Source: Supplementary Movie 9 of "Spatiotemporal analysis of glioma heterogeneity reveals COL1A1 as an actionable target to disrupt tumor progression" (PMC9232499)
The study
The authors examine how cells are arranged and how they move inside high-grade gliomas and at their edges, using histology, gene expression, living brain slices and imaging in live mice.

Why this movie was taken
It is one of a set (Movies 5 to 9) filmed at the tumour border in explant slices. NPA mouse glioma cells (NRAS-G12V, p53 knockdown, Atrx knockdown) carrying GFP were implanted into the striatum of mT/mG mice, whose cells all carry membrane tdTomato. About 19 days later the brain was cut into 300 µm slices, cultured and filmed on a confocal microscope at 37 °C. Green: tumour cells. Red: host tissue, described as normal brain parenchyma. Single merged panel, one imaging plane, no collagen knockdown or drug. One frame every 10 min, 186 frames, about 31 h. No clock or scale bar is visible; scale is not stated for this movie. The legend is shared by all five movies, so what is particular to this slice is unsure.

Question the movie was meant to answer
How do glioma cells at the tumour border move over time, and does their movement differ between areas of the border?

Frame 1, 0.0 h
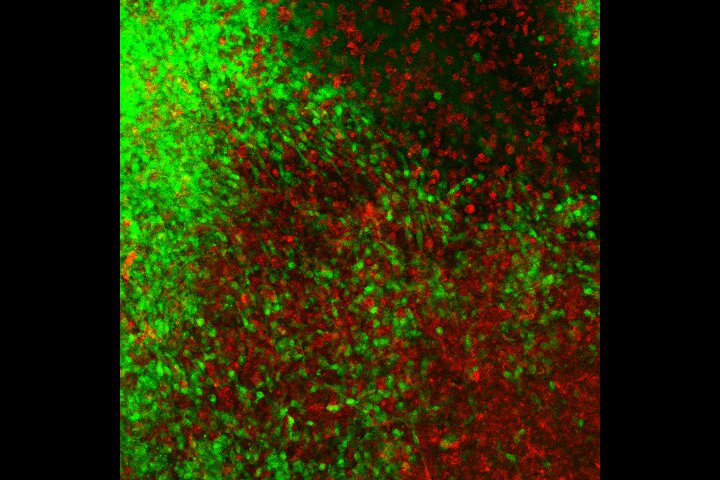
This slice holds a living glioma border, where GFP-labelled NPA tumour cells meet host brain whose cells all carry membrane tdTomato. NRAS-G12V drives growth signalling in the tumour cells, while loss of p53 removes a brake on division and survival. The tdTomato marks neurons, glia, vessels and infiltrating immune cells alike, so only shape and setting hint at which is which. In other work, glioma cells invade singly or in streams, extending a leading process and pulling the soma after it, often along vessels or fibre tracts. The movie asks whether such movement differs between areas of the border.

The tumour has already infiltrated, with no sharp edge: a nearly confluent GFP mass thins into scattered, mostly rounded cells among host tissue, and the far parenchyma holds few. Beside the mass, spindle-shaped tumour cells lie roughly parallel, pointing obliquely away from it. This suggests shared guidance or collective movement, but one frame cannot show direction or speed. Next to them, separate round tdTomato cells occupy a region with little continuous tissue signal. They are probably macrophages or other immune cells in a loosened, damaged or fluid-filled zone, though tissue lying partly outside the imaging plane could also leave it dark.

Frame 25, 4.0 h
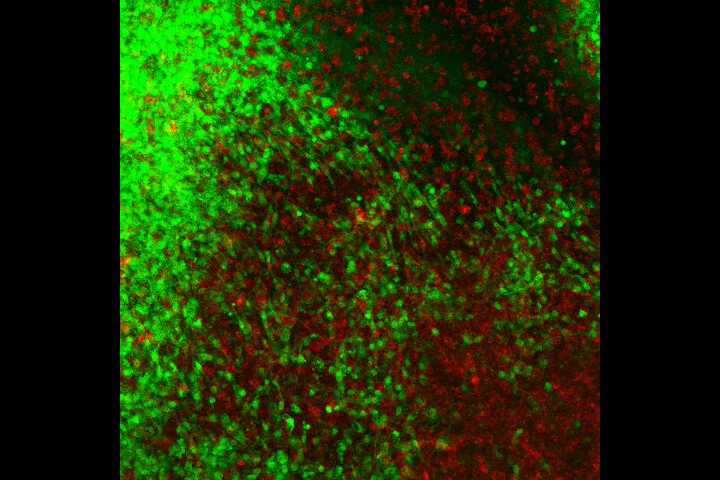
The border is remodelling by exchange of cells within a stable layout, not by advance of a solid front. The aligned zone beside the mass keeps its oblique orientation while its individual spindle-shaped tumour cells come and go, which suggests that lasting local cues or neighbour contact, not one cell's shape, set the axis. By 4 h, similarly oriented tumour cells also lie farther along the edge of the loosened zone, so the alignment has spread or new cells have entered the imaging plane. Net direction along the axis is still unresolved.

Movement does differ by area. In the far parenchyma several isolated tumour cells stay almost where they were, probably held by dense neuropil or simply not migrating.

Host cells move too: one bright, round tdTomato cell at the edge of the mass travels steadily toward the aligned zone, roughly two cell widths in under three hours. Its neighbours in the loosened zone also rearrange, which fits motile immune cells, though passive floating remains possible.

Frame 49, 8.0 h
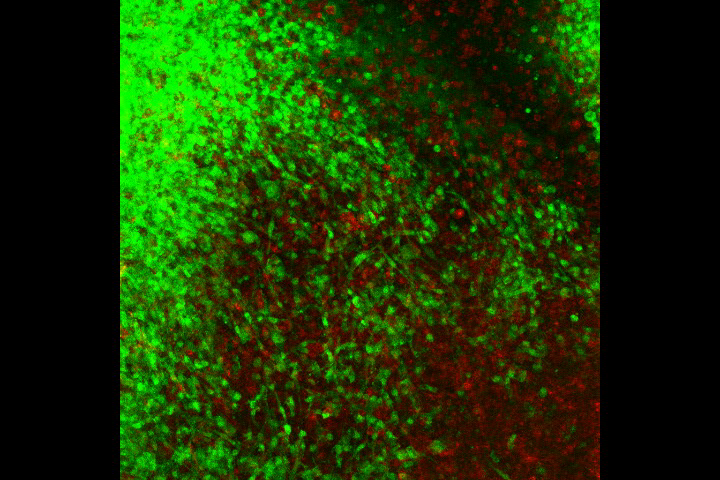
The tumour margin is filling in while its cells use at least two modes of movement. GFP cells now crowd more densely at the shoulder of the mass, where round tdTomato cells previously had more room, and a second tumour front beyond the loosened zone has enlarged. Migration into these areas, or a small focus shift, fits better than division alone over four hours.

The aligned zone keeps its oblique axis with changing spindle cells, but from about 5.3 h others beyond it lie across that axis. Guidance is therefore local, not one uniform stream. Large, pale, rounded tumour cells persist among the spindles, probably non-migrating or enlarged by abnormal division.

In the loosened zone, one small round GFP cell moves about five cell widths, away from the parenchymal side and toward the open end of the gap and the main mass, fastest between about 5.2 and 6 h. It stays round and shows no process throughout, so passive carriage is as likely as amoeboid crawling. The tdTomato cell that had travelled along the mass edge slows markedly, while isolated tumour cells in the parenchyma still shift only with the slice.

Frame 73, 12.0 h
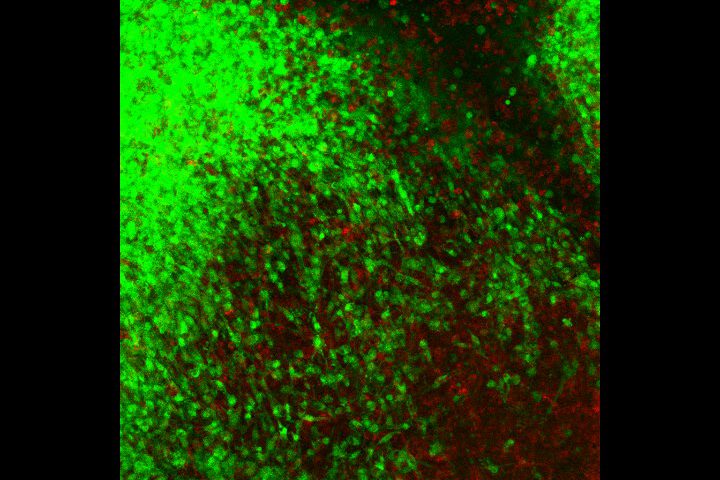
Tumour cells are now forming short files within the border as well as filling it in. Beyond the aligned zone, elongated GFP cells join end to end from about 8.5 h into a strand several cells long, steeper than the main axis; by 12 h it is clearest in its lower part. A similar file lengthens beside the loosened zone from about 10 h. The cells are probably following a shared track such as a vessel, though no continuous tdTomato tube shows one. The original aligned zone holds fewer distinct spindles, yet those left keep the oblique axis.

The parenchyma gains a mobile tumour cell: an elongated GFP cell comes in at its edge from about 11.3 h and by 12 h points a long process into the neuropil, while neighbouring round cells stay put.

Both tumour fronts crowd further into the loosened zone. There, the small round GFP cell moves on toward the main mass until about 9.3 h, then stops. The earlier tdTomato traveller stays put and gains some overlapping GFP signal, from either engulfed tumour material or a tumour cell lying over it.

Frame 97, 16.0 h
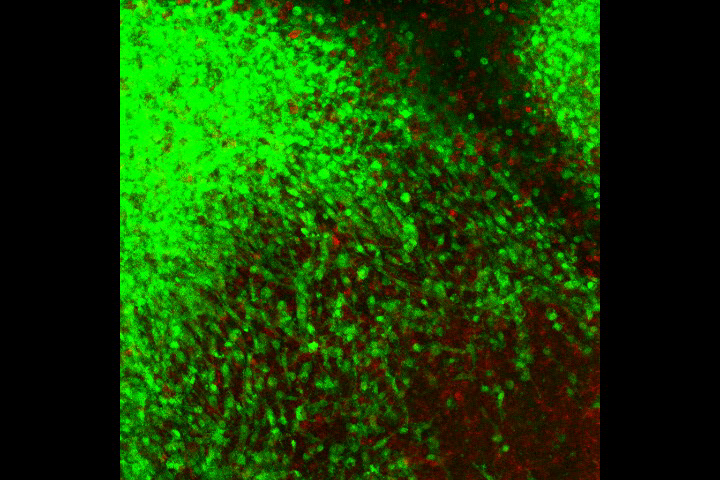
A tumour cell now invades the parenchyma by following its own leading process. The elongated GFP cell that arrived at the edge extends a long process and its soma follows, moving about seven cell widths between 12 and 15.5 h relative to the surrounding tissue, near two widths per hour. It stops beside an isolated round tumour cell, and by 15.8 to 16 h a new process points back toward the border. Such extension followed by somal translocation resembles the way neurons migrate [PMC7490296]. Nearby, a cell in a small group shifts its soma about one width into a short process from about 14.7 to 15.7 h, while round tumour cells barely move. Mobility here therefore differs from cell to cell.

Beside the mass, spindle-shaped tumour cells become more distinct again from about 14 h and now also align down its flank, on much the same oblique axis. Shared tissue cues or contact between neighbours probably maintain it, though a focus shift could contribute. One bright, elongated GFP cell at the mass edge slides along its own long axis, away from the mass, by about two cell widths between 12 and 13.3 h.

Both tumour fronts crowd further into the loosened zone, and the former tdTomato traveller stays in place.

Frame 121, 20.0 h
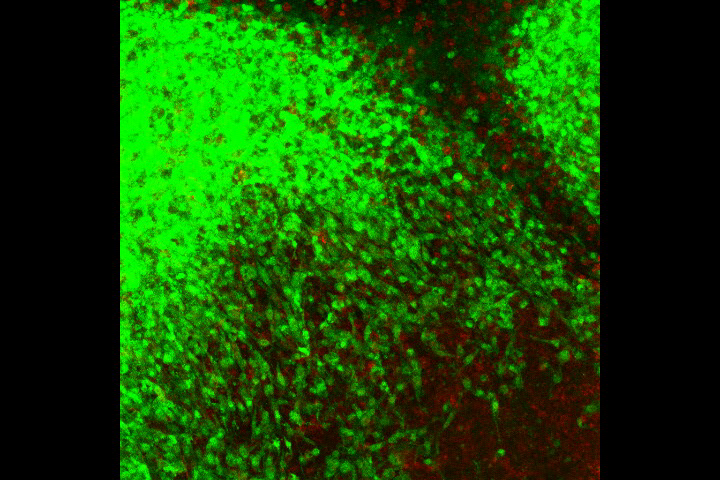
A roaming tumour cell turns back toward the border while its neighbour stays anchored and probes. The cell that had entered the parenchyma follows its new process away from the round cell and, by 19 to 20 h, has moved four to five cell widths back beside other tumour cells at the edge. Invasion here is therefore not a one-way advance; the cell probably re-chooses its route as it meets tissue or neighbours. The neighbouring cell that had just shifted into its short process now holds its soma fixed while the process lengthens to three or four cell widths, clear by about 18 h. It extends without net travel, probably sampling the neuropil.

Tumour cells keep closing the loosened zone from both sides. The shoulder of the main mass becomes more continuous with GFP cells, and the second front widens and lengthens, so the round tdTomato cells are confined to a narrower band. Migration and division could both contribute, but part is bulk displacement: the main mass and the host cells inside it shift together, about one cell width toward the parenchyma over these hours.

The aligned zone and the flank hold their oblique axis throughout, supporting a lasting cue.

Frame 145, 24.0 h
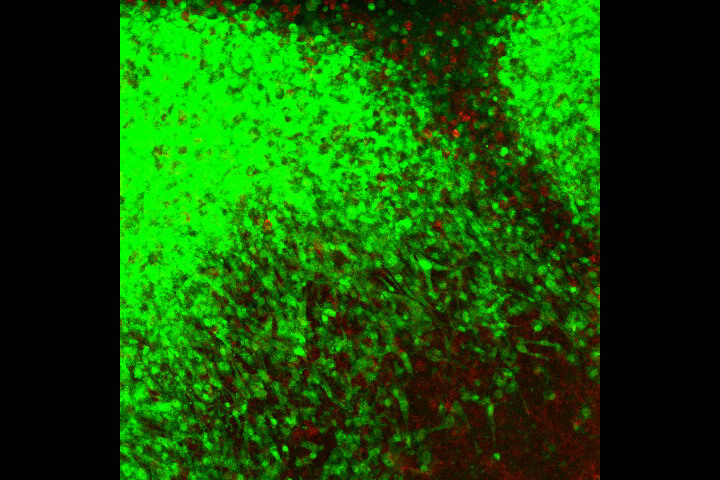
A host cell now migrates out of the dense tumour toward the aligned zone, so traffic across this border is not only tumour-cell invasion. This bright, rounded tdTomato cell covers about five cell widths. The surrounding tissue shifts up to one and a half widths the same way, so the cell's own travel is three to four. It moves early, nearly stops around 22 to 22.6 h, then speeds up after 23.3 h. That stop-and-go path suits a macrophage or microglial cell crawling between tumour cells, though shape alone cannot identify it. The earlier tdTomato traveller can no longer be followed among crowding GFP cells.

Spindle-shaped tumour cells keep the oblique axis in the aligned zone. There one large, bright spindle lies along it, and from about 22.3 h a separate, transverse tumour cell presses against its side, so that by 24 h the pair resembles one branched cell.

At the parenchymal edge the process-bearing cell keeps its long process and still does not advance. The roaming cell, by contrast, draws back about two to three cell widths toward a small tumour-cell group by 22 h, and other cells there extend and withdraw thin processes. Probing and short reversible moves thus occur side by side.

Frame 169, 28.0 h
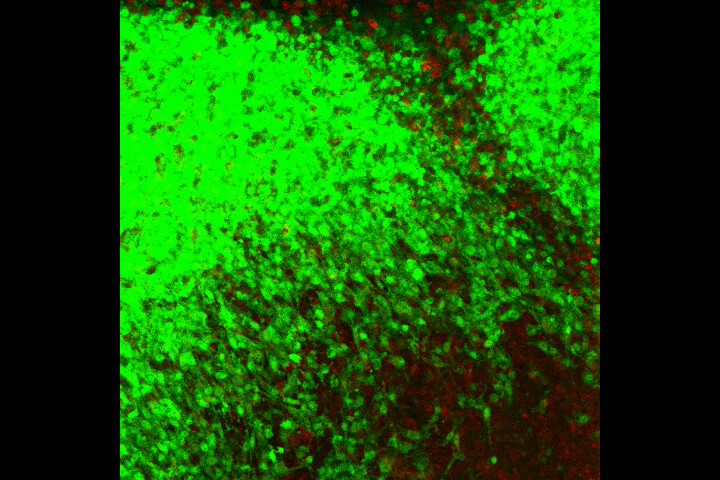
Tumour cells keep narrowing the loosened zone, while near the parenchyma cells rearrange more than they invade. Two GFP cells there come to overlap, and a long process reaches into the neuropil from about 25.5 h. One cell body slides about one width toward the base of that process, but the overlapping pair then stays put, becomes irregular and multipolar, and the process is largely lost by about 27.3 h. By 28 h the two bodies are drawing apart again. The process therefore did not lead to an advance in these hours, while the neighbouring process-bearing cell keeps its soma and process in place.

In the aligned zone, the transverse tumour cell lying against the large spindle breaks contact by about 26 h. Contacts between neighbours are thus brief compared with the axis they share.

Host cells behave differently too. In the gap, several bright tdTomato cells come together between about 25.3 and 26 h and stay clumped, probably immune cells adhering or crowded by the encroaching fronts. The stop-and-go tdTomato cell continues more slowly, covering about two cell widths, mostly after 25.3 h.

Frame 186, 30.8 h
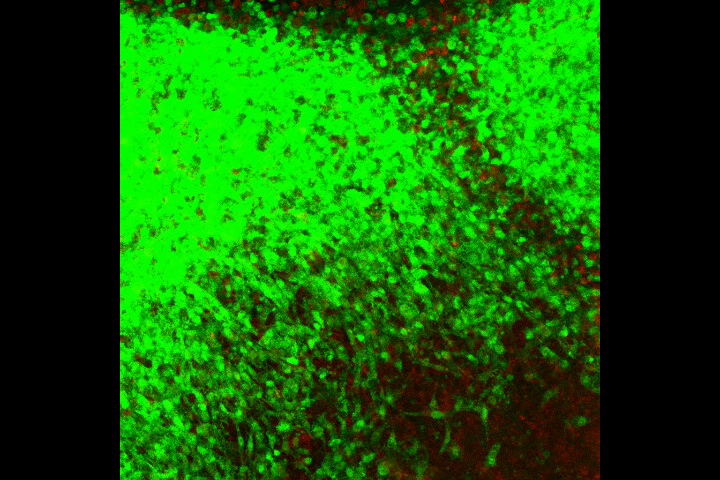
Tumour cells keep closing the loosened zone, and GFP cells spread among the host cells from both fronts, splitting the tdTomato band into smaller patches. Most tumour cells along the shoulder show no common orientation, unlike those on the flank and in the aligned zone, so filling here need not be streaming. Local migration, division and inward displacement of whole tumour regions could all contribute.

At the parenchymal edge, tumour cells are moving as well as probing. The overlapping pair separates: one becomes a slender spindle with a long process running back to its neighbours, while another body moves about three cell widths and by about 30 h lies against the previously isolated round cell. Contact between bodies on the way leaves its identity uncertain. A further GFP cell, clear from about 29.2 h, ends with several thin processes, one along the tissue edge. The older process-bearing soma stays put.

The stop-and-go tdTomato cell reverses, moving about two cell widths back toward the mass against the tissue's own shift, and fades. Over 31 h, movement thus differed by area: oriented turnover beside the mass, filling of the gap, and a mix of anchored and roaming cells in the parenchyma.

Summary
This explant keeps a living glioma border in which GFP tumour cells, tdTomato host cells and dense neuropil meet. At 0 h, spindle-shaped tumour cells already lie obliquely beside the mass, while scattered cells reach toward the parenchyma. Individual spindles turn over, but the axis persists for 31 h and spreads down the flank from about 12 to 14 h, so neighbour contact or a tissue cue probably maintains it. Throughout, the loosened zone is filled from both fronts, and by 30.8 h round tdTomato cells occupy only a narrow, broken band. Migration and division may contribute, but part of the closure is bulk displacement: the main mass and the host cells within it shift about five to six cell widths toward the parenchyma over the movie. GFP brightening and saturation, tdTomato dimming and focus change may exaggerate the filling. At the parenchymal edge one tumour cell travels about seven cell widths behind a leading process (12 to 15.5 h), then turns back, while others stay anchored and extend long processes. One tdTomato cell crosses the tumour toward the aligned zone between 20 and 24 h, stop-and-go, and reverses after 28 h.

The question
Partly answered. Cell behaviour clearly differs by area. Beside the mass, cells share an oblique axis (0, 16 and 30.8 h), and one cell slides outward about two widths between 12 and 13.3 h. In the loosened zone, two fronts converge (8, 16, 24 and 30.8 h). At the parenchymal edge, immobile round cells, anchored probing cells (16 to 30.8 h) and at least one fast, reversible migrant (near two cell widths per hour at 12 to 15.5 h) coexist.

What remains unresolved is the net direction of the aligned population: a shared axis does not show whether cells stream one way or both, and the tissue itself moves along with them. Tracking corrected for local tissue displacement, in several planes and slices, is needed. One slice cannot show how general the pattern is.

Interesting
First, some tumour cells at the parenchymal edge hold long processes without moving for 15 h, while a neighbour follows its process, repolarises and returns. The processes could be path-sensing protrusions, like the leading process of a migrating neuron [PMC7490296], or resemble the tumour microtubes known from other gliomas [PMC7881116]. I am confident of the movements and shapes, not of their function. Membrane-labelled tumour cells imaged in z-stacks, with actin or microtubule inhibition, would test this.

Second, round tdTomato cells populate the loosened zone, clump around 25.3 to 26 h and become hemmed in, while another host cell crosses the tumour. They may be macrophages or microglia that hinder or aid invasion. Their identity is only a guess; Iba1, CD68 and Ly6G staining, then depletion of the identified population, would test it.

Third, large, pale, rounded tumour cells lie among the spindles, clearly at 8 h. They could be polyploid, which p53 loss permits, or swollen and dying. My confidence is low; a nuclear reporter, DNA-content staining and a death dye would separate these.

